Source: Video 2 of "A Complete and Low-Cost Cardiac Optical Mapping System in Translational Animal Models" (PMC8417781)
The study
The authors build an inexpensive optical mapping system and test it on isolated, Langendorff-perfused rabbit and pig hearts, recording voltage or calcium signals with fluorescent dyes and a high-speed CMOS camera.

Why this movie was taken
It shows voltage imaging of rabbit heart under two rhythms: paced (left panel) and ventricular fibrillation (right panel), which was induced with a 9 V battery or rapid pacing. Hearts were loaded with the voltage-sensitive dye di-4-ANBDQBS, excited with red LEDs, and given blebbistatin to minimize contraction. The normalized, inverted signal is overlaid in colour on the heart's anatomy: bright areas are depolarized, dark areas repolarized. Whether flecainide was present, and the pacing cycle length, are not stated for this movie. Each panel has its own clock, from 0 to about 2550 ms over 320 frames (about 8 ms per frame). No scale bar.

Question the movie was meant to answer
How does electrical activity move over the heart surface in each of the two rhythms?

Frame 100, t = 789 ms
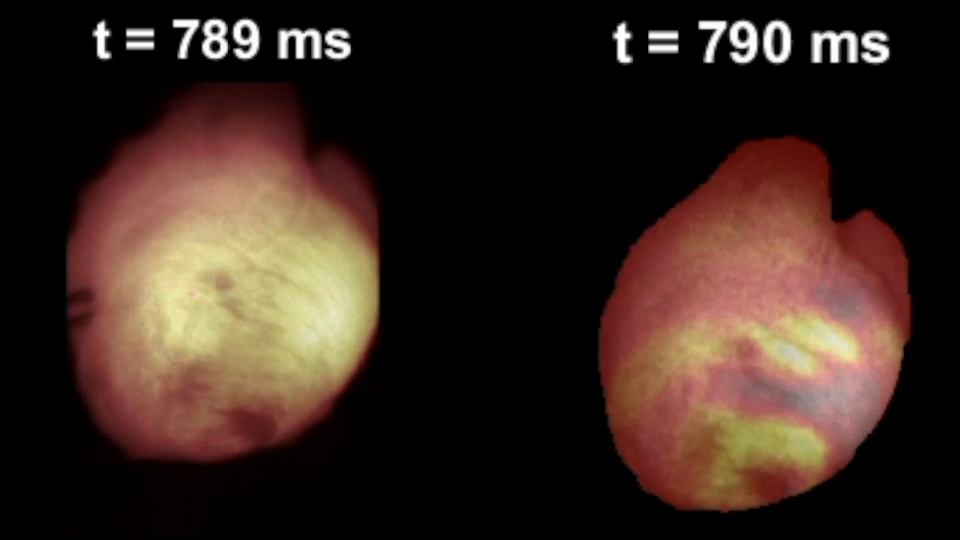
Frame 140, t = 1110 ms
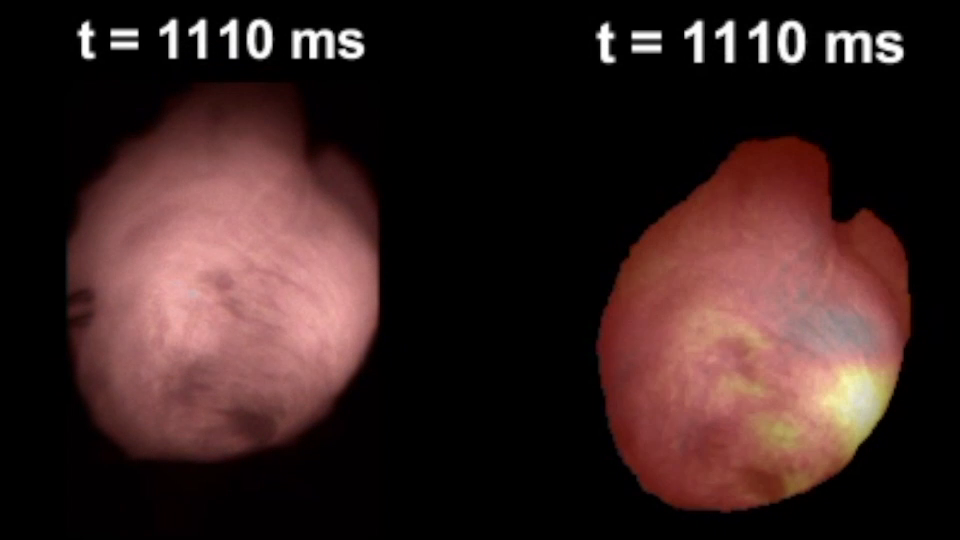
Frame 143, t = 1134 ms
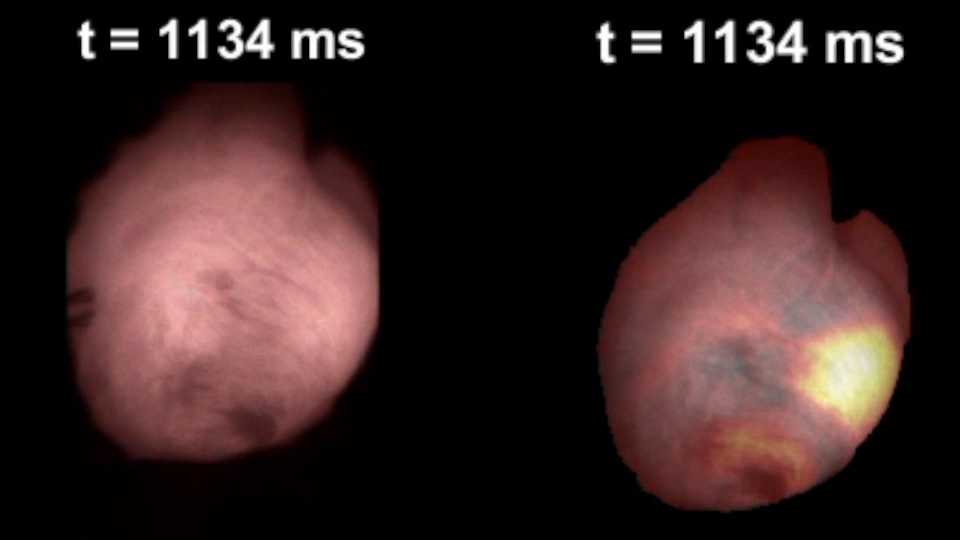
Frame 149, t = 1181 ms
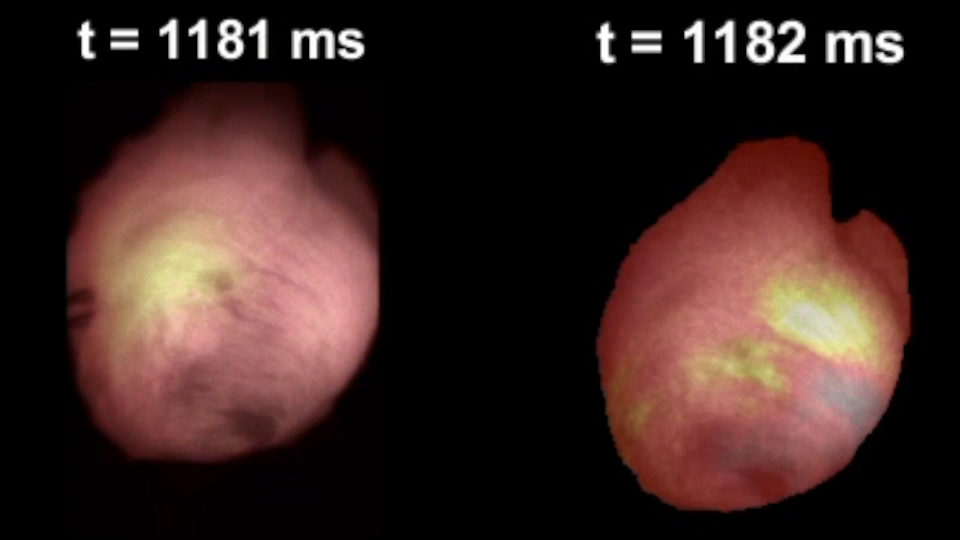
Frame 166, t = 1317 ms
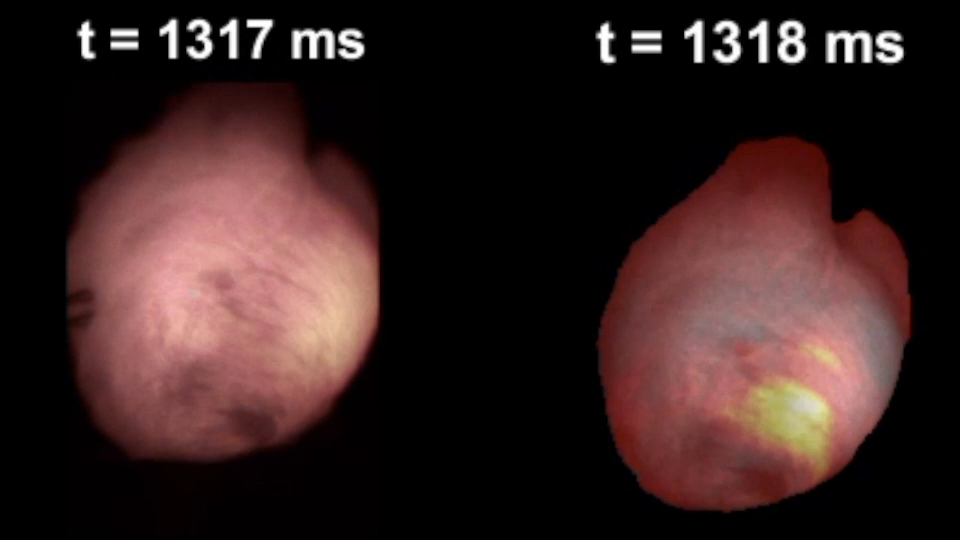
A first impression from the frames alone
The flank edge fires on a steady cycle of about 120 ms that surface waves do not reset. The flank edge or lower flank fires near 511, 639, 862, 990, 1110, 1230, 1590, 1726, 1838, 1950, 2085, 2213 and 2446 ms, and the waves then usually run toward the base. The rhythm persists while mid-ventricle and base patterns change from cycle to cycle. At 1590 and 2078-2086 ms the edge fires before a converging surface wave arrives, and at 2334 ms before two waves merge. A visible surface circuit is therefore not needed to drive it. Inference: a source just around the flank margin or deep in the wall, such as a re-entrant filament or Purkinje or papillary tissue, may organize this episode.

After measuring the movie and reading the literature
A steady beat inside a fibrillating rabbit heart
In one fibrillating rabbit heart filmed for 2.5 seconds, a band near the tip (21 of 21 beats) and the left ventricular flank (18 to 20 of 21) kept a beat of about 119 thousandths of a second while the right and mid ventricle did not; the source paper already maps both places as one frequency zone, and where the beat starts cannot be told.

The idea that a hidden source at the flank edge drives this fibrillation did not pass the tests available here. Lower-edge activity began apart from inland muscle in only 6-9 of 16-21 cycles, depending on threshold. The rim led inner muscle consistently in only two of six flank segments. The two regular zones showed no detectable shared beat-to-beat jitter, though jitter of 3-5 ms is finer than the 8 ms frames. Panoramic, transmural or ablation tests cannot be run on this file.

What is real is a steady rhythm in part of the left ventricle. I recovered a voltage-like signal from the colour overlay and removed a whole-heart flicker that looks like display scaling. An apical band fires in 21 of 21 cycles at 119 +/- 6 ms. The flank follows in 18-20 of those 21, with very uneven strength. Both peak at 8.37 Hz. Phase lock to one fixed clock has a median R of 0.95 in the apical band and 0.80 in the flank region, but 0.20 in mid-ventricle and 0.27 in the right ventricle; filtered noise exceeds 0.70 in 1% of trials. No reference choice changes this. So the rhythm persists while other surface patterns change, but it belongs to a shared zone and is steadiest at the apical band, not at the flank edge (lower rim median 0.63). No stimulus tested reset.

The earliest consistent activity is at the lower-flank corner, 64 ms before the apical peak, in 19 of 21 cycles; activity then climbs toward the base. Muscle in mid-ventricle beside the corner is often active first, so a partly visible surface circuit remains possible, although that limb is not phase-locked. I give an unseen or intramural source 0.45 and a visible circuit 0.3. Re-entrant filament, Purkinje or papillary origin is untested.

The pig and calcium movies show no such clock (0 of 2) but are different preparations, and the pig has locally steady patches. The paced panel has little 8.4 Hz power, so a pump artefact is unlikely.

Fig. 4C of the source paper already maps flank and apical band at about 8.3-8.8 Hz against slower right ventricle and base. Its legend says flecainide, yet the heart resembles that of Fig. 3B, so drug status is uncertain. About 9 Hz is normal for rabbit fibrillation under blebbistatin (PMC7264405). What is left is a phase relation and an early corner, in one heart over 2.5 s.

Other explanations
A. Partly visible surface re-entry (flank, base, mid-LV, corner), 0.3, raised. For: 10-15 of 16-21 lower-rim onsets have connected or earlier inland activity; the cycle average shows basal flank at 99-109 ms, then mid-LV and the corner at 0-19 ms. Against: the mid-LV limb is not phase-locked (median R 0.20, 0% of 418 points above 0.70).

B. Two zones with similar period but no common source, or regions held to a similar rate by refractoriness, 0.18. For: no shared jitter detected; pig heart also has locally steady patches. Against: stable phase relation over about 20 cycles.

C. Motion or pump artefact at 8.4 Hz, 0.05. For: very strict timing in the apical band beside a dark spot. Against: signals propagate, little 8.4 Hz power in the paced panel, action-potential-like traces in Fig. 4C.

D. Display scaling or chance, 0.02. Against: same lock with no or another reference; R far above filtered noise. The noise null is broadband, not a model of fibrillation.

Posterior-surface versus intramural source is inside the main explanation and cannot be separated here.

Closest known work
Nearest: PMC8417781 (source, opened). Same two-part frequency zone in Fig. 4C. Left as new: only the phase relation between the two parts, the up-flank direction and the early corner, all from one heart.

PMC7264405 (opened by keyword): rabbit fibrillation with blebbistatin at 9 +/- 2 Hz (N=10), with dominant-frequency maps. Same rate; no fixed-phase zone in the passages read.

PMC7983010 (opened by keyword): rat fibrillation; stronger gap-junction coupling raises frequency dominance and stabilises rotational activity. Different species and perturbation.

PMC4637469 (opened by keyword): simulated rabbit fibrillation with hidden filaments and epicardial breakthrough. Plausibility for a deep source only.

PMC5327492 (opened by keyword): same group's panoramic system; one camera cannot follow waves out of view.

PMC13327769 (opened by keyword): rabbit optical plus electrical mapping methods.

PMC3917859: title and abstract opening only (Purkinje model).

Classic mother-rotor and frequency-domain papers were not found by the searches; that this is a known kind rests on established knowledge.

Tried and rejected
Display scaling: rejected with three reference choices. Noise regularity: rejected for flank and apical band, not for mid-LV or RV. Other periods: folding strongest at 119.5 ms of 15 tried. 'The edge fires first and alone': came out against, 6-9 isolated of 16-21. My earlier eye impression that the edge is separate in most cycles is withdrawn. Beat-to-beat link of the two zones: not detected, weak test. Rim-before-inner: 2 of 6 flank segments; on the RV rim inner muscle leads in the two upper segments. Back-tracing: threshold-dependent, not relied on. Checks gave no output; redone in a check. No quantitative comparison with the Fig. 4C traces. Spontaneous waves only, so true reset was never tested by a stimulus.

